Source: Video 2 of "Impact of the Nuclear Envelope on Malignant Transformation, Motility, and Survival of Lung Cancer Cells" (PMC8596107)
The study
The authors compare nuclear pore complexes in non-cancer and lung cancer cell lines, and treat cells with small alcohols reported to loosen the permeability barrier inside the pores, or with chemically similar control compounds.

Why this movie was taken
It is one of a set of 2D motility recordings, alongside untreated cells, other compounds and a combination. It shows A549_3R cells, a highly metastatic human non-small cell lung cancer line selected in mice from A549, on a collagen-based matrix with 2% 1,2-trans-cyclohexanediol (a barrier-loosening compound). Cells were in medium with the compound for 10 min before recording began. Single-panel greyscale transmitted-light time-lapse at 37 °C, with no fluorescent marker. One frame per 600 s for 10 h (61 frames). No clock or scale bar is printed; pixel size is not given.

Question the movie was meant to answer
How do the shape and movement of these cells behave over 10 h in this compound?

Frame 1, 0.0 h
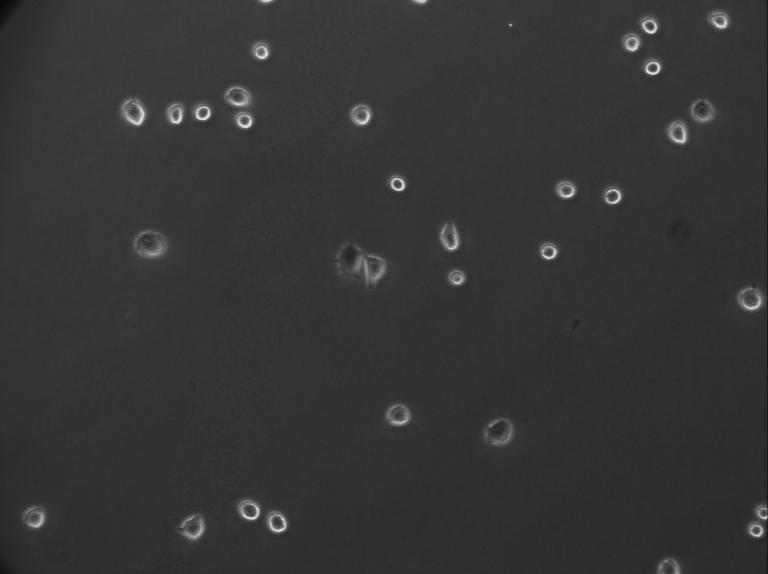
These are A549_3R lung cancer cells, metastatic relatives of A549, sitting mostly as singles on a collagen-based matrix. To crawl, such cells normally grip collagen through integrins, push out a flat lamellipodium by actin polymerisation, and pull the rear forward with myosin. Nuclear pores do not drive this directly, but their FG-nucleoporins form a barrier, held partly by weak hydrophobic contacts, that controls which proteins enter and leave the nucleus. The diol is reported to loosen that barrier. At 2% it may also disturb membranes, adhesions or actin, so movement alone cannot show that pores are the cause.

After about 10 min in compound, most cells are compact and poorly spread: they are rounded and thick enough to give bright phase halos. A minority hold more contact with the matrix, including several broader, dimmer cells, a touching pair with flattened, angular outlines, and a few tapered cells that have some front-rear asymmetry. No cell shows a broad, well-developed lamellipodium. The rounding could be an early retraction caused by the diol or incomplete spreading after plating; without a pre-treatment frame I can't separate these. Whether the cells spread, crawl, stay arrested or die is what the next 10 h should show.

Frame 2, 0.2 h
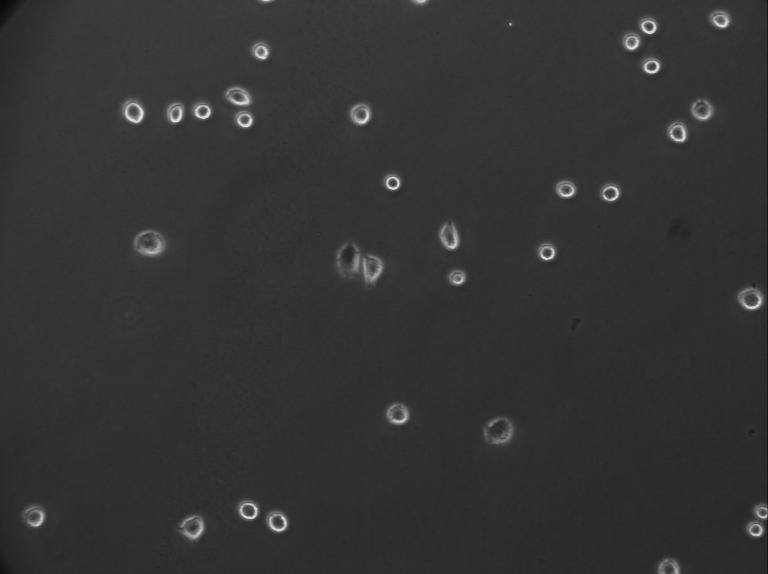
The cells that still held the matrix are giving up contact rather than spreading, which favours retraction in the diol over incomplete spreading after plating, the choice I left open at the start. In the touching pair, the flatter cell has drawn in its margins to a narrower outline with a sharper halo, and a thin gap now separates it from its neighbour, which has also narrowed slightly. An angular cell in the upper-left row has pulled in its corners and become rounder, and the broad cell below that row is slightly more compact.

Rounding within 10 min probably reflects cortical tension outpulling weakened adhesions or reduced actin protrusion. That is fast for an effect through altered gene expression, though it doesn't exclude faster consequences of leaky pores. A few already round cells have shifted by a fraction of their diameter with no visible leading edge, so passive drift on loose attachments is likelier than crawling. Most cells have stayed put, and none is visibly breaking up.

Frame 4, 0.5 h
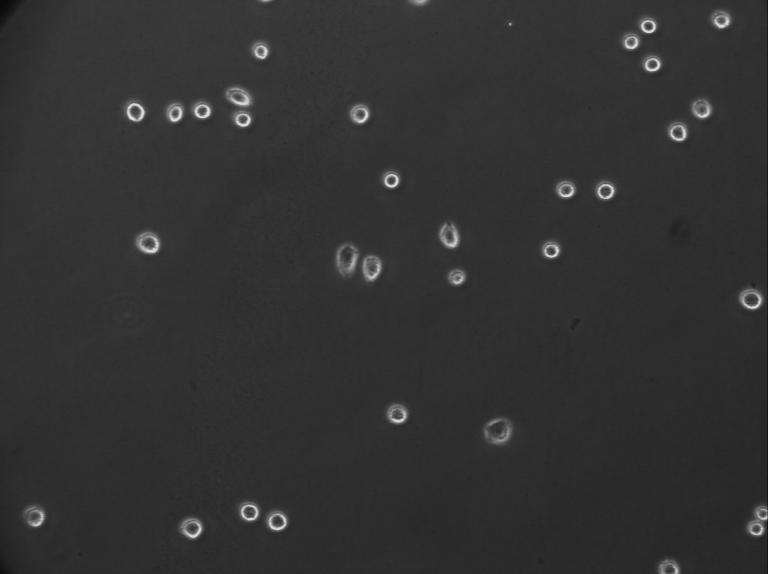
The A549_3R cells that still gripped the matrix keep withdrawing, one at a time, so the population is losing the adhesive polarity it would need to crawl. The broad cell at the left contracts steadily into a thicker, bright-rimmed body, and the angular cell near the lower-left pair loses its point mostly in the last 10 min. In the central pair, the smaller cell pulls in its corners and trailing tip, widening the gap. The staggered timing probably reflects how much adhesion each cell had left against cortical tension.

Resistance remains: the tapered cell beside the pair keeps its notched end, one upper-left cell stays elongated, and the broad lower cell is still flat and dim despite a smoother margin.

Several round cells shift slightly in different directions, which argues against a shared current or stage drift. Local slipping or rolling on weak attachments is likely, though weak protrusion below this resolution is possible. The cells remain intact, so this looks like rounding without visible lysis.

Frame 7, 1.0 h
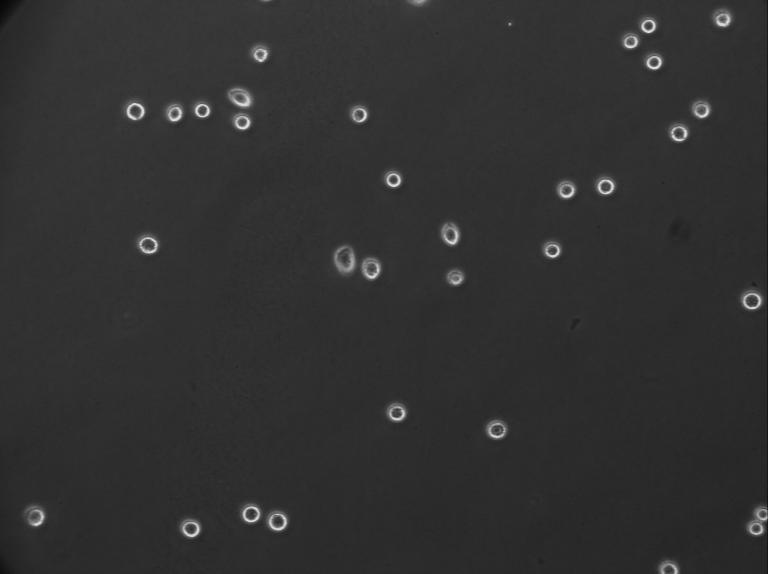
The last clearly flat A549_3R cell has now let go, so even cells that resisted the first half hour are being brought to the rounded state. The broad lower cell, still dim and spread at 0.5 h, first draws in to a form with one pointed side, is a compact oval by 0.8 h, and ends as a bright-rimmed round cell. That lingering point was probably a last attachment resisting cortical tension; once it gave way, the cell pulled up into a thicker body, hence the stronger halo. Its smaller outline therefore need not mean lost volume.

The other holdouts change more slowly. The tapered cell's notched end draws together into a blunt tip, and the smaller cell of the pair becomes rounder. Its larger neighbour smooths its lower end but stays dim and oval, and the upper-left elongated cell keeps a pointed end, so some polarity or adhesion remains.

Already round cells shift only slightly, with no leading edge, and none visibly breaks up.

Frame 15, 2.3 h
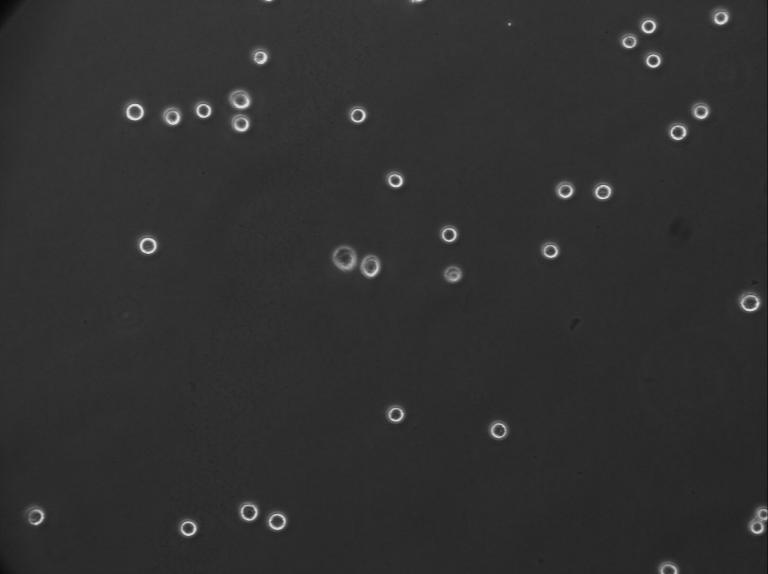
The last polarised A549_3R cells are losing their front-rear shape, so by 2.3 h almost no cell keeps the asymmetry that crawling needs. The tapered cell beside the pair still has its blunt end at 1.2 h but is a compact, bright-rimmed round cell by 1.3 h, then stays that way. This looks like a final attachment giving way under cortical tension within one 10 min interval. The upper-left elongated cell gives up its point more gradually, becoming nearly round.

The pair behaves differently: the larger cell shortens and rounds in outline but keeps a broad, soft, dim rim, and its neighbour remains oval. They may still be partly flattened, or swollen with diluted cytoplasm; brightness alone cannot tell. The small cell to their right also turns greyer and less sharply rimmed, possibly early membrane damage, though a focus shift could look similar.

Other cells move less than a diameter in 80 min, and none respreads, so there is no sign of adaptation yet.

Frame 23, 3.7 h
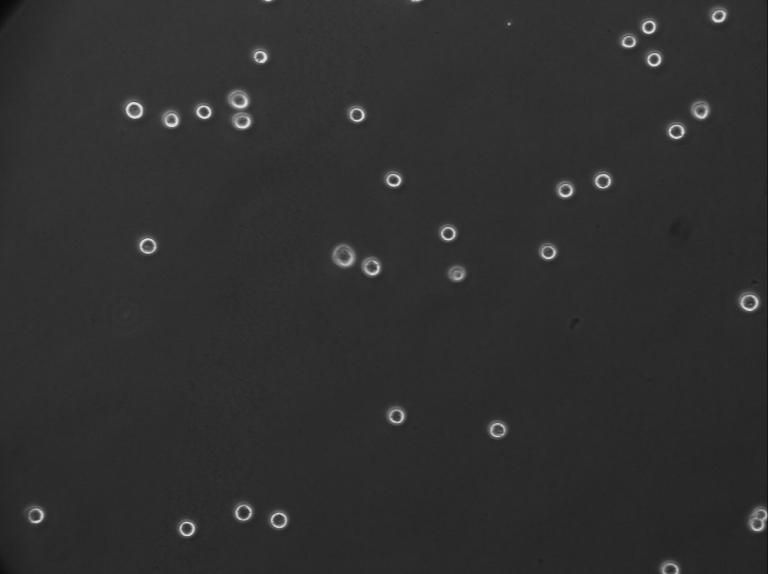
The A549_3R cells have settled into a rounded, non-migrating state: over these 80 min none respreads or extends a visible leading edge, so there is still no sign of recovery in the diol. The smaller cell of the central pair changes most in shape, drawing in from an oval to a nearly round outline, probably as cortical tension removes its last asymmetry. Its larger neighbour shrinks slightly but keeps its soft, dim rim.

Movement looks passive. The right-hand cell of the mid-right pair stays put until about 3.0 h, then shifts roughly half a diameter, mostly by 3.5 h, while its neighbour barely moves; a weak attachment probably slipped.

The small grey cell stays grey beside sharply rimmed neighbours, making a field-wide focus shift unlikely. An upper-right cell also turns greyer from about 3.0 h. This could be early membrane damage or dilution of the cytoplasm, but individual lifting remains possible. Neither cell visibly breaks up, and greying alone doesn't establish death.

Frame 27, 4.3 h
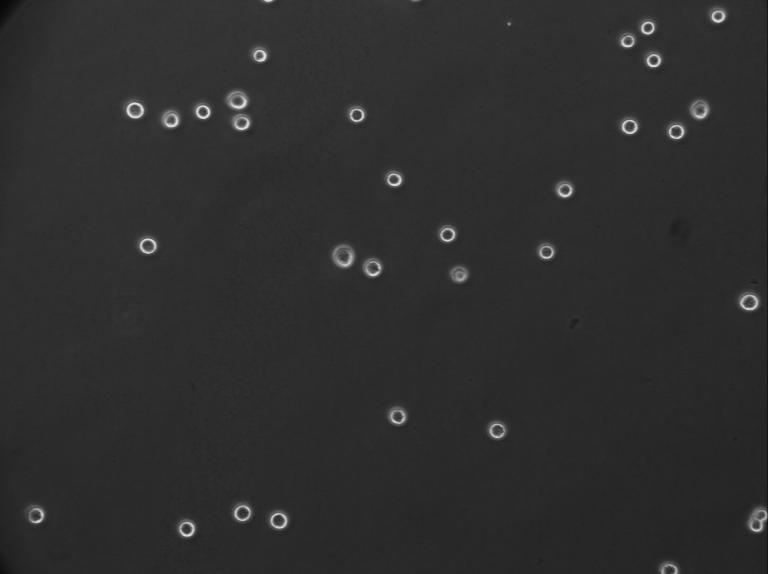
One A549_3R cell has come almost completely loose, while the rest remain rounded and arrested. The right-hand cell of the mid-right pair, which had slipped half a diameter earlier, now travels about three diameters up toward the upper-right group. It goes in uneven steps: about one diameter by 3.8 h, less by 4.0 h, roughly two by 4.2 h, then none. It stays round and bright-rimmed, with no visible leading edge or tail, and its last step is probably too fast for ordinary adhesive crawling. Rolling or drifting after its remaining attachments failed, then catching again, fits better. Its neighbours barely move, so flow alone isn't enough; each cell's grip must differ. Brief amoeboid movement by small blebs can't be excluded at this sampling.

The small grey cell stays dim and looks grainier inside, and the grey upper-right cell loses more of its sharp rim. That strengthens the case for gradual damage, but both remain whole, so death isn't shown.

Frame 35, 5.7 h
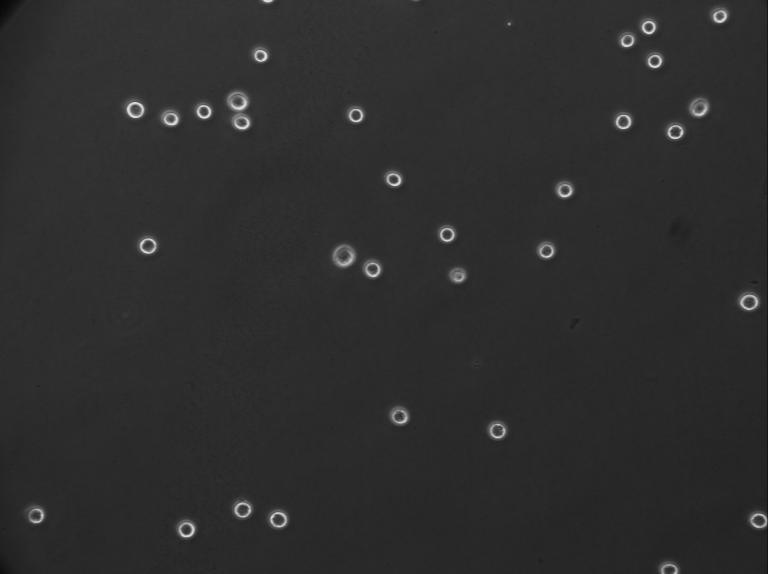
The A549_3R cells remain rounded and arrested, but at the lower right edge two small round bodies become one. They began as separate round cells, drew together over the first 3 h, and were still pressed together at 4.3 h, each with its own rim. By 4.5 h the partition between them is gone and they share one dumbbell outline; this is oval at 4.7 h and nearly round by 5.0 h. The merged cell is about a quarter wider than the average of the two, as expected if their volumes pooled, so overlap or one cell slipping out of view is unlikely.

This could be a late cytokinetic furrow regressing between daughters still joined by a bridge, or fusion of two cells; either would probably leave a binucleate cell, but I can't see nuclei. In fibroblasts, the final cut between daughters normally depends on adhesion signals and stalls without them [PMC5823655], so weak adhesion might contribute here. A small point shows intermittently at the former notch from 4.5 to 5.3 h, perhaps folded membrane or a midbody remnant.

The cell that had travelled to the upper-right group creeps less than half a diameter, mostly by 5.0 h, then stops, which supports its having caught again. The two greyed cells stay dim without breaking up. No cell respreads after nearly six hours in the diol.

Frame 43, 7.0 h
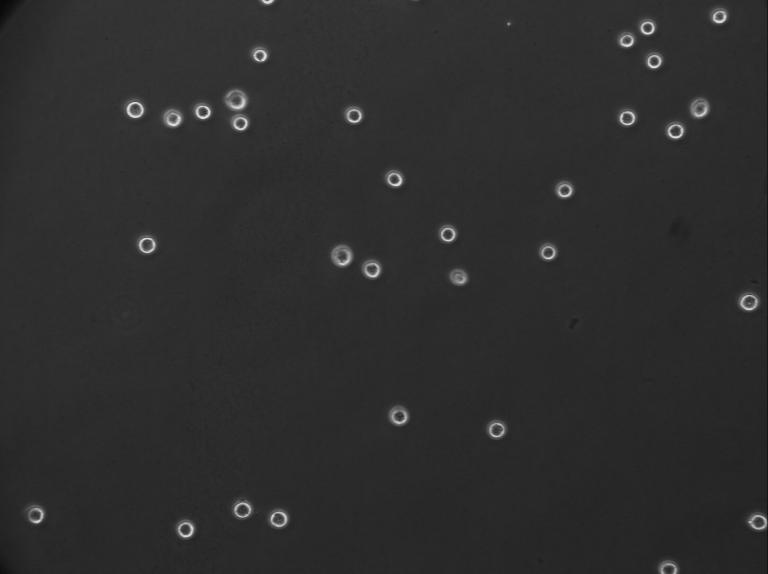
The A549_3R cells hold their rounded, arrested state, with none respreading or forming a lamellipodium by 7.0 h. Most stay almost exactly in place, so they are not actively migrating, yet most still have some hold on the matrix. The cell that had travelled to the upper-right group shifts about a quarter diameter, mostly by 6.2 h, then stops, like the earlier slips.

The merged cell at the lower right edge remains a single round body; the two lobes do not reappear. Its small point, absent around 5.7 to 6.0 h, returns at 6.2 h on the side of the former notch and persists to 7.0 h. A membrane fold, a midbody remnant, a small bleb or stuck debris would all look like this, but nothing spreads from it, so it is not a leading edge.

Damage, if that is what greying means, advances little. The small central cell stays dim and grainy without losing more of its rim. The left-hand cell of the two below the centre becomes slightly broader, with a thicker, greyer rim along one side, while its companion keeps its outline. Slow swelling or membrane leakage is possible, though a change in its height would look similar. No cell visibly breaks up.

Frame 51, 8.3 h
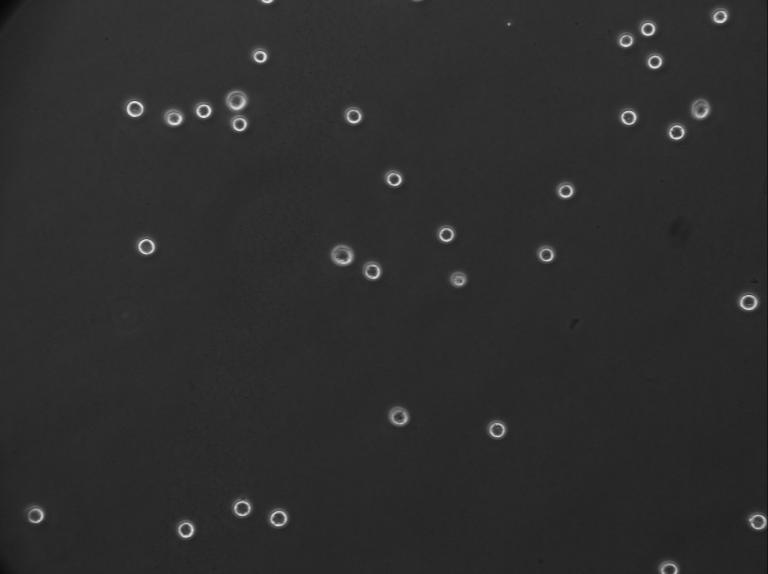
The A549_3R cells remain arrested, and little changes over these 80 min: every cell stays round and none respreads or forms a lamellipodium. Once stage drift is allowed for, the typical cell moves only about a twentieth of a diameter and the largest shift is about 0.15, in scattered directions, so even slipping has nearly stopped. After more than eight hours in the diol there is no sign of adaptation, although most cells keep their sharp rims and probably intact membranes.

The left-hand cell of the two below the centre goes on changing slowly: it broadens a little more and its rim turns thicker and greyer, while its companion stays sharp. That fits gradual swelling or dilution of the cytoplasm in one cell, but local lifting remains possible. The small grey central cell stays dim and grainy without fragmenting, and its size varies from frame to frame with no clear trend, so I can't call it dying. The merged cell's point is still prominent at 8.2 h and shorter at 8.3 h, again without any spreading from it.

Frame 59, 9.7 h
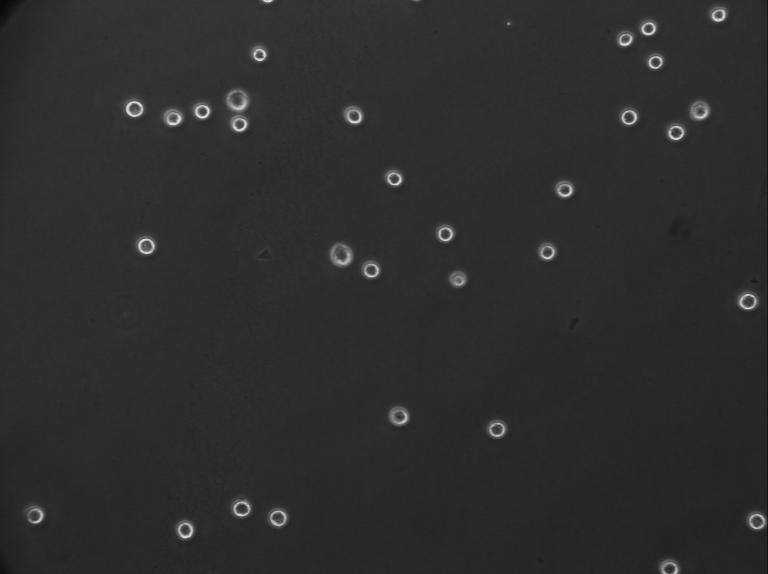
The A549_3R cells stay rounded and arrested to 9.7 h: none respreads or extends a lamellipodium, and positions barely change. Shifts are about a tenth of a diameter or less and share no direction, so I see no slow creep in any cell.

The two largest, dim-rimmed cells change most. The one at the end of the upper-left row turns into a softer, slightly broader ring from about 9.0 h, while its close neighbour stays sharp, so a field-wide focus shift is unlikely. Swelling or a leaky membrane diluting its cytoplasm is possible, but so is local lifting. The larger cell of the central pair becomes slightly oval, probably by uneven cortical relaxation, with no protrusion.

The small grey central cell stays dim and grainy but holds its size, and the greyed cell below the centre changes little further. The merged cell's point shortens and is gone by 9.5 h, which argues against early spreading there. Overall, the cells lost shape and motility early and didn't recover, mostly without visible lysis; this can't show whether leaky pores are responsible.

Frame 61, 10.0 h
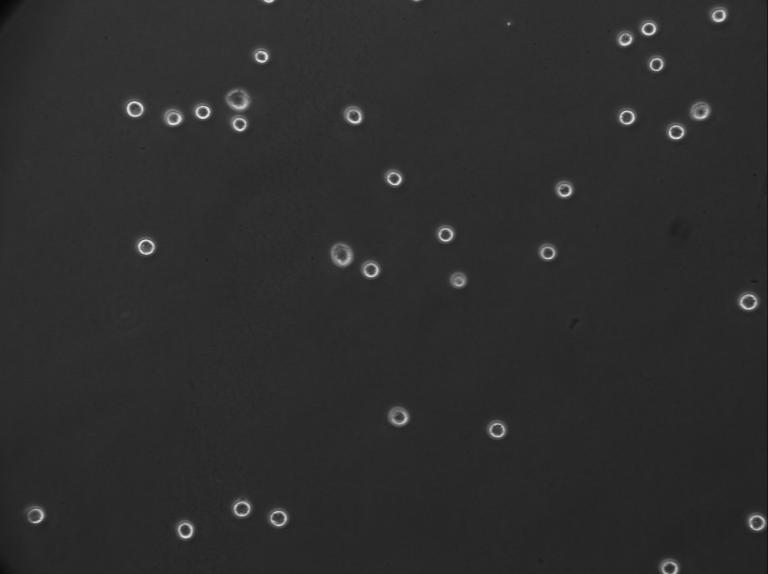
The largest A549_3R cell at the end of the upper-left row is losing its even round shape, while the other cells stay rounded and arrested to the end. Its upper rim is slightly softer and uneven at 9.8 h, and by 10.0 h the cell is mildly lopsided, drawn out to one side with a thin, broken rim along the top. A broad bleb where the cortex has weakened could do this, and so could uneven relaxation of the cortex or a change in tilt. Its outline does not grow as it deforms, so these frames add no support to the swelling I suggested at 9.7 h. A late attempt to spread is less likely without a thin, flat margin, but one frame can't exclude it.

A few compact cells shift by about a tenth of a diameter, in different directions and without a front. Over 10 h in the diol, then, adhesion and polarity were lost mostly within the first 2 h and never visibly regained. Most cells keep sharp rims, but whether they are alive, or could recover after washout, remains untested here.

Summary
A549_3R cells crawl by balancing actin-driven protrusion and integrin grip on collagen against myosin-driven cortical tension. Here the balance shifts towards contraction. At 0.0 h, after about 10 min in the diol, many cells are already round, while a minority remain broad, angular or tapered. These lose contact one by one: most, including the last clearly flat cell, have rounded by 1.0 h, and the tapered cell by 1.3 h. By 2.3 h almost no cell keeps a front-rear axis, and none visibly regains one.

From then on most cells hold their place, so some attachment probably persists. One slips about three diameters between 3.7 and 4.2 h without a visible front, then catches again. Two small neighbours merge into one round cell from 4.5 h. A few cells turn grey or soft-rimmed, and one large cell becomes mildly lopsided at 10.0 h, possibly from cortical or membrane damage. None visibly breaks up. The diol is known to open the pore barrier in permeabilised cells at 5% [PMC4421796], but effects on membrane, adhesion or actin could also explain this.

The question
The movie answers the descriptive question clearly: in this compound, the cells become or stay round and show no convincing active migration over 10 h. Comparing 0.0 with 1.0 h shows the early loss of spreading; 4.3, 7.0 and 10.0 h show sustained rounding with mostly tiny shifts. The one long displacement, between 3.7 and 4.3 h, looks passive, though brief blebbing motility can't be excluded at 10 min sampling.

Whether the compound causes this needs the companion recordings, identified by their captions. Untreated cells are spread from the start and crawl throughout. In the control diol, 1,4-cyclohexanediol at 2%, many cells also begin round, but a good share spread within an hour or so and crawl. So the initial rounding may be partly a general effect of handling or added solute, while the failure to respread is what sets this compound apart, in one field each. None of this shows whether nuclear pores are responsible, whether the cells are alive, or whether they would recover.

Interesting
1. Two separate round cells at the lower right edge draw together over about 3 h, then share one outline at 4.5 h and are nearly round by 5.0 h. The merged cell's width matches the two volumes pooled. I'm confident that they merge, but not how: a late cytokinetic furrow may regress, or two cells may fuse. Labelled histone, membrane and midbody markers would tell.

2. No cell visibly completes division in 10 h, although a cycling A549 population this size would be expected to produce several. The cells may be arrested, or too damaged to cycle. I'm confident about the absence, but not the cause: the sample is small and rounding could hide mitosis. A cell-cycle reporter with matched controls and washout would test it.

3. Greying and softened rims appear in only a few cells, while close neighbours stay sharp, suggesting unequal tolerance of the diol. In the companion recording with 1,6-hexanediol at 2%, cells also stay round but most turn grey and lose their bright rims by 10 h, so rounding and greying can come apart. Individual changes in height could look similar, so confidence is moderate that cells differ and low that membranes leak. Propidium iodide, a volume marker and a nuclear-import reporter in the same cells could separate membrane damage from pore leakage.

